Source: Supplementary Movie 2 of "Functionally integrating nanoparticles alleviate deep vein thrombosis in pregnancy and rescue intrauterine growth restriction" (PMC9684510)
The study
The authors build nanoparticles from low molecular weight heparin carrying Tempol (an antioxidant) and linoleic acid, with or without CREKA, a peptide chosen because it binds fibrin. They test them in pregnant rats with a clot induced in the left iliac vein, either by partial ligation (stenosis) or by ferric chloride (FeCl3).

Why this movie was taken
It is live two-photon imaging of the left iliac vein of an anaesthetised pregnant Sprague-Dawley rat (gestational day 10) in the FeCl3 model (filter paper with 10% FeCl3 laid on the vein for 5 min). FITC-labelled human fibrinogen, given by tail vein at the time of clot induction, marks fibrin (green). Cy3-labelled CREKA nanoparticles (CTLH NP) were injected by tail vein after the clot formed (red; colour inferred from the dye). In this single merged view, overlap looks yellow to orange. 17 frames, covering 0 to 4 h after nanoparticle injection; frame interval and scale are not given, and no clock is printed.

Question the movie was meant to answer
Where and when, if at all, does nanoparticle signal appear in the injured vein, and how does its position relate to the fibrin signal?

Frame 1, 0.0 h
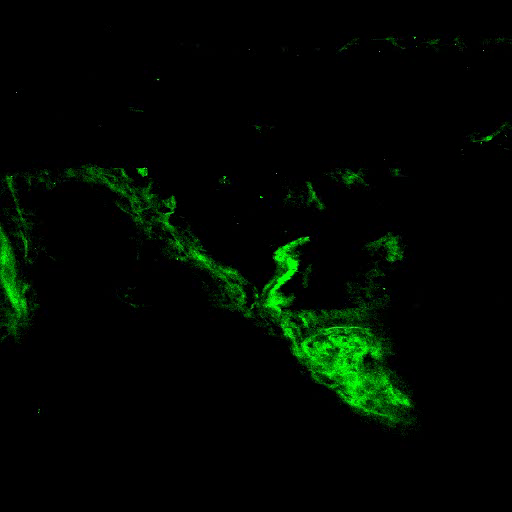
The injured iliac vein already holds a fibrin-rich deposit, and no nanoparticle signal is detectable on it yet. Normally the endothelium keeps venous blood fluid; in other work, ferric chloride causes oxidative damage and red-cell aggregation at the wall, and thrombin then turns fibrinogen into a fibrin mesh that traps platelets and red cells. Pregnancy adds a procoagulant background. FITC-fibrinogen given at induction was therefore available to be built into the clot as it formed, and here it concentrates in an elongated, heterogeneous mass with strands, dark pockets and a thin curved rim.

The dark pockets are probably trapped cells or unlabelled spaces, and the rim may be fibrin lining the wall or the clot edge. A fainter fibrous tract tapers away from the mass, with a bright kinked strand near their junction, perhaps clot in a side branch or fibrinogen caught in perivascular tissue. Because labelled fibrinogen can also leak through damaged wall, and collagen can contribute signal, I would not call every strand thrombus.

The experiment now asks whether circulating Cy3-CREKA particles reach this deposit and stay. CREKA should favour fibrin, but penetration will depend on residual flow and mesh porosity. This frame is the pre-accumulation baseline.

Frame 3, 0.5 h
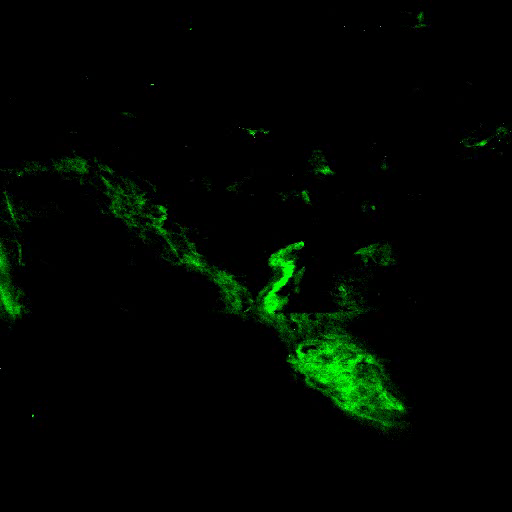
The fibrin deposit persists through the first half hour, and the Cy3-CREKA particles have not yet built up on it to a detectable level. The main mass, the tapering tract and the kinked strand all remain. The mass dims and the strand straightens partway through, but both largely recover, so I read this as breathing or a focal shift rather than lysis and regrowth. The curved rim is now less distinct, probably for the same reason, so it is weak evidence for a wall lining.

The particles should already be circulating, yet no lumen-wide Cy3 signal shows. Their blood concentration may be below detection, or little blood may be passing through this blocked segment. CREKA can bind only fibrin that particles reach, so slow delivery and gradual capture could delay visible accumulation, though weak binding is not excluded. Stable fibrin is also unsurprising: heparin restrains new thrombin activity but does not itself dissolve formed fibrin.

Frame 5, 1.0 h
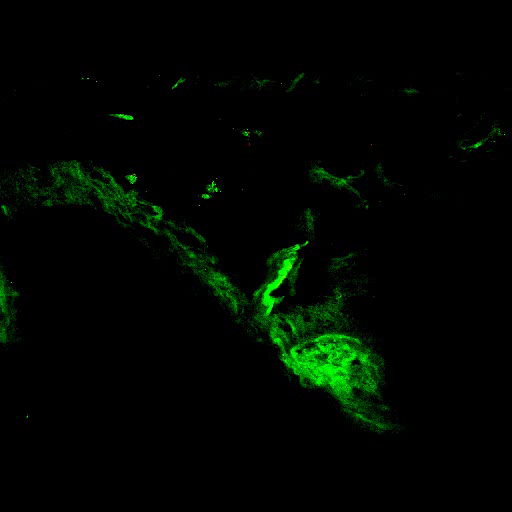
The fibrin deposit is still holding at one hour, and Cy3-CREKA particles have not accumulated on it. A few faint Cy3-channel specks lie near small fibrin-labelled patches outside the main mass. A similar speck was already there at 0.2 h, and the patches themselves carry no more Cy3 relative to fibrin than they did then, so these specks are not evidence that particles have arrived.

The curved rim is distinct again, which supports a real clot edge or wall lining that had slipped out of focus. The kinked strand now shows a bright core in a dimmer sleeve, perhaps fibrin inside a small side branch, though folded perivascular tissue could look similar. The mass's far end has dimmed while the tract away from it looks broader. With the tissue shifting, I would not call this lysis or clot growth.

An hour without capture shows that abundant fibrin is not enough for quick labelling, but not which step is slow. Poor flow past the clot, weak or gradual binding, or low Cy3 sensitivity would all look like this.

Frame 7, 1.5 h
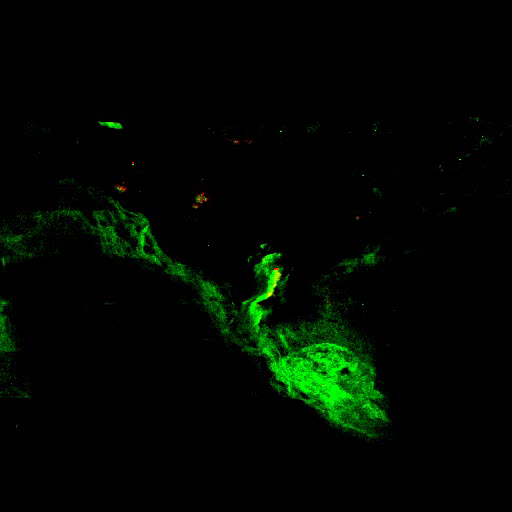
Cy3-CREKA particles are now being caught on fibrin, first on the kinked strand beside the main clot. Between about 1.2 and 1.5 h, Cy3 appears along one edge of the strand's outer half, mostly overlapping fibrin but ending in a small Cy3-dominant tip. Such edge-first labelling would fit particles arriving from a residual blood channel and binding the exposed fibrin face, which favours my side-branch reading without proving it.

The main mass carries almost no Cy3 despite its dense fibrin, so access may limit capture there. That contrast also argues against simple FITC bleed-through. Outside the clot, two small patches that showed only fibrin label at 0.2 and 1.0 h, at the same places relative to the strand, now hold more Cy3 than fibrin signal. They received fibrinogen first and particles later without moving, so they could be microthrombi, or resident phagocytes that took up both labels. Overlap fits CREKA binding, but physical trapping or leakage through injured wall could produce it too. The fibrin shows no clear loss.

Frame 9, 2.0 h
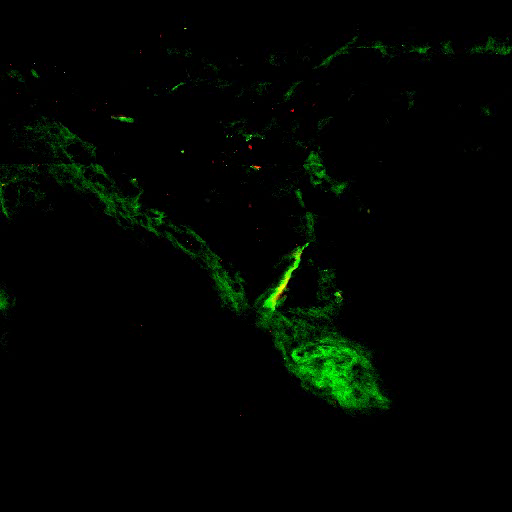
Cy3-CREKA particles are staying on the strand beside the clot, and capture now reaches closer to its base. Cy3 kept to the outer half at about 1.8 h, but by 2.0 h overlap with fibrin runs along much of the strand. Persistence through this movement fits binding or firm trapping rather than particles passing by. The spread may be new capture, but the strand has also straightened, so part of it could be a face newly turned into the focal plane; that also weakens my edge-first argument for delivery from a residual channel.

The main mass still holds only a few marginal Cy3 specks, so its dense fibrin remains largely unlabelled. It looks dimmer and smaller, but fibrous structures have also newly come into view elsewhere, so a focal shift is likelier than proven lysis. The tapering tract now shows paired strands around a dark gap with a few Cy3 specks, perhaps the walls of a small vessel. More scattered Cy3 specks suggest particles reaching surrounding tissue or small vessels.

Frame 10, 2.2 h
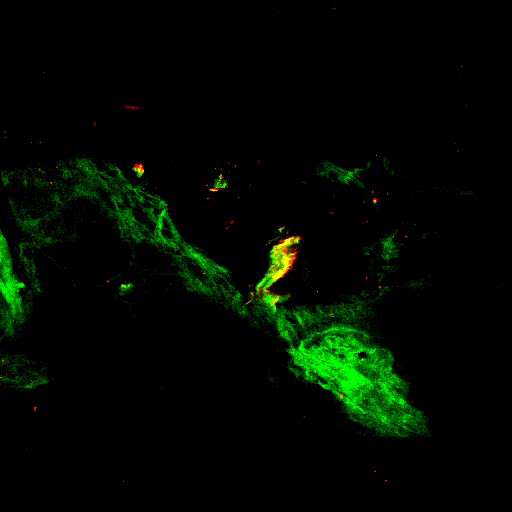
Cy3-CREKA particles now cover much more of the strand, which appears as a broad sheet where fibrin and Cy3 overlap across most of its outer part. A ragged Cy3-dominant fringe follows the edge facing away from the tract, and a little Cy3 reaches the base. The widening is probably a tilted sheet seen more face-on, since the surrounding tissue has shifted too. Yet Cy3 has also risen relative to fibrin, so continued capture is likely. The one-sided fringe restores some support for delivery along an exposed face, with particles piling up at the surface or sitting in adjacent cells or wall.

The main mass is bright and broad again with its rim distinct, so its dimming at 2.0 h was not lysis. It holds only isolated Cy3 specks, one beside a dark pocket, so fibrin abundance still does not predict capture. Some small outlying fibrin patches carry strong Cy3, consistent with accessible microthrombi or phagocytes.

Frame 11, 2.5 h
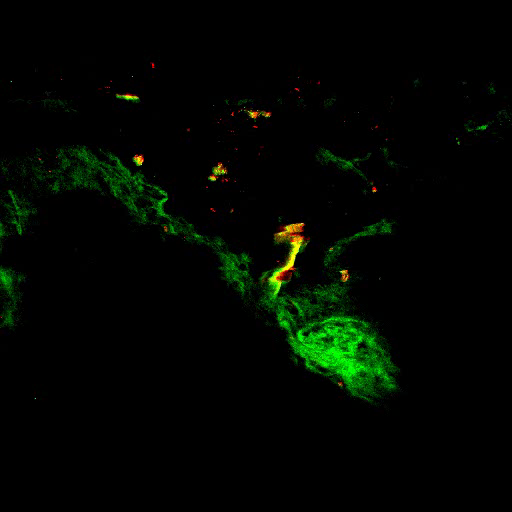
Cy3-CREKA particles are now held along nearly the whole strand, with Cy3 and fibrin overlapping from its outer end almost to its base, where fibrin dominated at 2.2 h. The strand is narrow again, so the earlier broad sheet was largely a matter of tilt. Its stepped outer end suggests tissue movement during scanning, so I would not read that shape as clot remodelling.

Beside the base, a dim Cy3-dominant pocket has appeared, partly enclosed by fibrin. It could be particles pooled in a small lumen, which would fit a side branch, or a phagocyte that has engulfed them.

The main mass still excludes particles apart from a speck retained at its margin. Its far end looks shorter and its dark pockets clearer, but with the plane shifting this is not proven lysis. Outlying patches with both labels are more numerous, including one near the mass, consistent with further capture or uptake at accessible sites, though some may simply have moved into focus.

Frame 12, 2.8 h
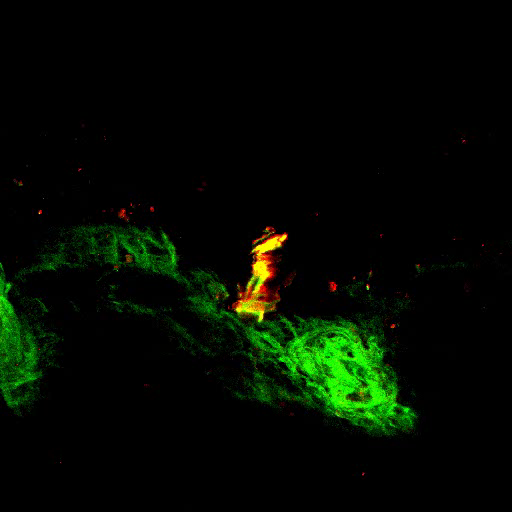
Cy3-CREKA particles now load the strand from its outer end right down to its base, and for the first time they also appear through the mesh of the main clot. The Cy3-dominant pocket seen at 2.5 h has given way to a broader zone along the same side, next to two parallel fibrin lines. This makes a single engulfing phagocyte less likely and favours particles held in or along a small fibrin-lined channel, though a tilted sheet could look similar. The strand's jagged breaks are probably motion during scanning.

In the main mass, Cy3 relative to fibrin has roughly tripled after staying flat for two and a half hours. It is weak, follows the fibrin pattern, and is locally stronger in a pocket near the far end. Particles therefore seem to be entering or coating the mesh, so the mass no longer excludes them. The plane has also shifted, exposing a new fibrous flank and a different section of the mass, so this layer may have begun loading a little earlier. The mass shows no net fibrin loss. Fewer outlying patches carry both labels, but with the tissue displaced, this cannot be read as clearance.

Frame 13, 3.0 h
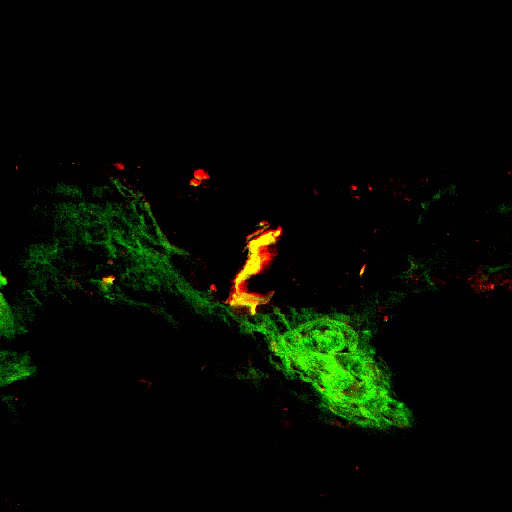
Cy3-CREKA particles remain firmly held on the strand, where overlap with fibrin now runs almost unbroken from outer end to base, and they are still building up in the main clot. The broad Cy3-dominant zone has become two fringes separated by a dark gap, and the parallel fibrin lines are no longer distinct. This weakens my 2.8 h channel reading: a folded sheet with particles along one face, now seen more edge-on, fits as well.

In the main clot, Cy3 relative to fibrin has risen again and now follows most of the mesh, including the far-end pocket. This section closely resembles the one seen at 2.2 h, when the mass was nearly bare, and its Cy3 share is about five times higher now. Focus alone therefore cannot explain the gain. Fibrin shows no convincing loss.

Two rounded, Cy3-dominant bodies outside the clot sit where the fibrin-labelled patches have been all along, so they are probably the same fixed phagocytes, microthrombi or aggregates, now richer in particles. A diffuse Cy3 patch lies in distant fibrous tissue, so not all retention need involve fibrin. The tract's dark gap has largely filled with mesh, weakening my small-vessel suggestion there.

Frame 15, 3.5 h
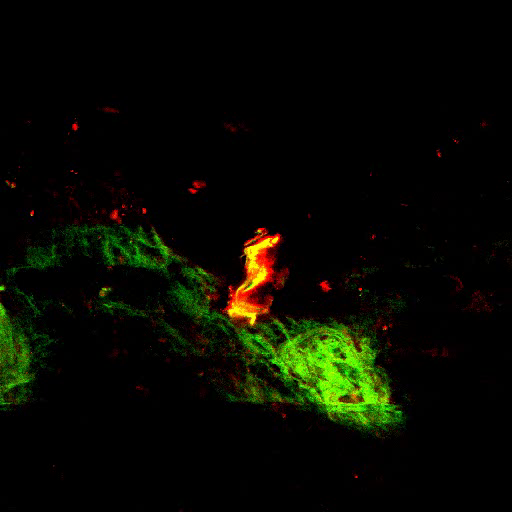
Cy3-CREKA particles are now accumulating through the main clot as well as on the strand. Cy3 relative to fibrin in the mass has risen steadily since 3.0 h, to about half the displayed FITC signal, and it tracks the fibrin mesh. This section is almost the same as at 2.8 h, yet the ratio is about three times higher, while fibrin brightness is unchanged. FITC bleed-through should not grow while FITC stays constant. The tract also carries less than half as much Cy3 as the mass at matched fibrin brightness, so one uniform bleed-through or gain change does not fit. Slow entry and progressive binding or trapping fit better. The second fibrin mass is beginning to gain Cy3 too.

On the strand, the dark gap has partly filled and a dim side lobe is visible, with parallel fibrin lines below. These features were also present at 2.8 h, so their return mostly reflects the tissue swinging back to that view.

The rounded pair of Cy3 bodies has kept its place since it carried fibrin label alone. It showed some fibrin overlap at 3.2 h, then dimmed. That favours stationary phagocytes, microthrombi or lodged aggregates over circulating particles. Fibrin shows no convincing loss.

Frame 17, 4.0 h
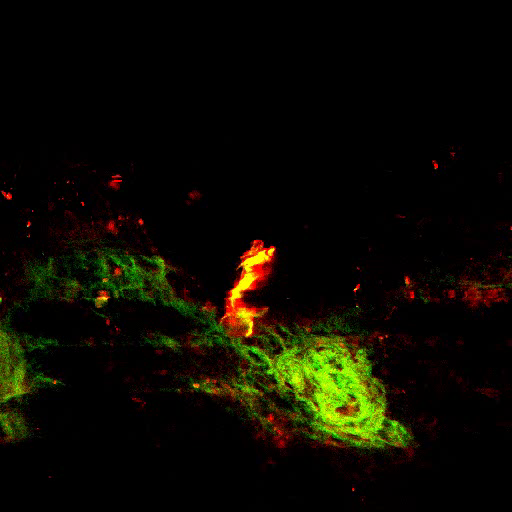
By four hours, Cy3-CREKA particles are still most concentrated on the strand, but they have also loaded the main clot throughout, and weaker Cy3 has spread into other fibrin and nearby tissue. In the mass, Cy3 now reaches about two-thirds of the displayed FITC signal and continues to follow the mesh, with the far-end pocket standing out. The second fibrin mass has caught up to a similar share, and the tract has risen more modestly. Labelling is therefore spreading from the first site to the bulk fibrin, with no plateau yet.

Diffuse Cy3 also lies along the mass's outer flank and in distant tissue with little fibrin label, probably from leakage, phagocyte uptake or newly focused layers. Some of the general rise may therefore be particles or dye outside fibrin. On the strand, the gap filled at 3.8 h and reopened as the side lobe vanished, again a matter of tilt.

Fibrin shows no convincing loss. Early capture was delayed and local, so accessibility probably set the order, but the bulk clot was not closed to particles. Without a non-CREKA control here, specific binding is unproven. The outlying pair has dimmed while the mass brightened, which argues against a simple increase in Cy3 detection.

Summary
Damaged vein wall triggers thrombin to build fibrin, and circulating particles can bind only the fibrin they reach. At 0 h the FITC-fibrin mass, tract and kinked strand were already present, without detectable Cy3-CREKA particles, and none built up on them through 1.2 h. Between about 1.2 and 1.5 h, particles appeared along one edge of the strand. They covered much of it by 2.0–2.2 h, nearly its whole length by 2.5–3.0 h, and remained at 4.0 h. Tissue movement changed the strand's apparent width, but retention persisted.

The main mass stayed almost bare through 2.5 h, then loaded progressively. Its Cy3 signal relative to FITC, in display units, rose from about 0.05 to 0.15 at 2.8 h, 0.25 at 3.0 h, 0.47 at 3.5 h and 0.68 at 4.0 h, following the fibrin mesh. The second fibrin mass and the tract gained Cy3 later, and some spread into fibrin-poor tissue. Fibrin showed no convincing loss, as expected if heparin restrains new clotting without dissolving formed fibrin.

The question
The movie largely answers where and when. Particles appear first and most strongly on the strand beside the main clot: absent at 1.2 h, along one edge at 1.5 h, broad at 2.2 h, and nearly end to end at 3.0 and 4.0 h. The main mass follows more than an hour later and is labelled throughout by 4.0 h, still rising. Overlap with fibrin is strong in both, with Cy3-dominant fringes and outlying bodies. The mass's rise is not FITC bleed-through: FITC stayed constant, near-identical sections showed it, and the tract lagged at matched FITC. Strand timing is clear to about 15 minutes. A plane shift at 2.8 h blurs the mass's onset. Fibrin-specific binding, and whether the strand is intraluminal thrombus, remain unproven from one drifting, merged plane without non-CREKA particles.

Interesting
First, the strand captured particles over an hour before the larger main mass, which then loaded through its mesh. Flow, porosity or exposed CREKA sites could set this order; CREKA recognises fibrin–fibronectin complexes (PMC9985238), so fibronectin content could matter too. I am confident of the order, not its cause. A flow tracer, size-graded inert particles and CREKA staining of clot sections would separate delivery from binding capacity.

Second, capture became visible only after more than an hour. The companion stenosis movie shows its main clot labelling clearly by about 1.25 h, and CREKA particles in jugular-vein clots elsewhere peaked at 105 min (PMC9985238), so slow build-up may be general. There, some FITC-bright bands stayed nearly Cy3-free beside a saturated clot, so FITC brightness alone does not ensure capture. Slow delivery, leakage, phagocyte carriage or a detection threshold could each contribute. Blood Cy3 measurements and volumetric imaging would help.

Third, two small bodies outside the clot kept their places relative to the strand whenever in view. They carried fibrin label first, gained Cy3 by 1.5 h, and later became Cy3-dominant. They could be resident phagocytes clearing both labels, microthrombi or lodged aggregates. Fixed position is fairly secure; identity is not. Macrophage, neutrophil and platelet labelling, with non-CREKA particles, would test this.

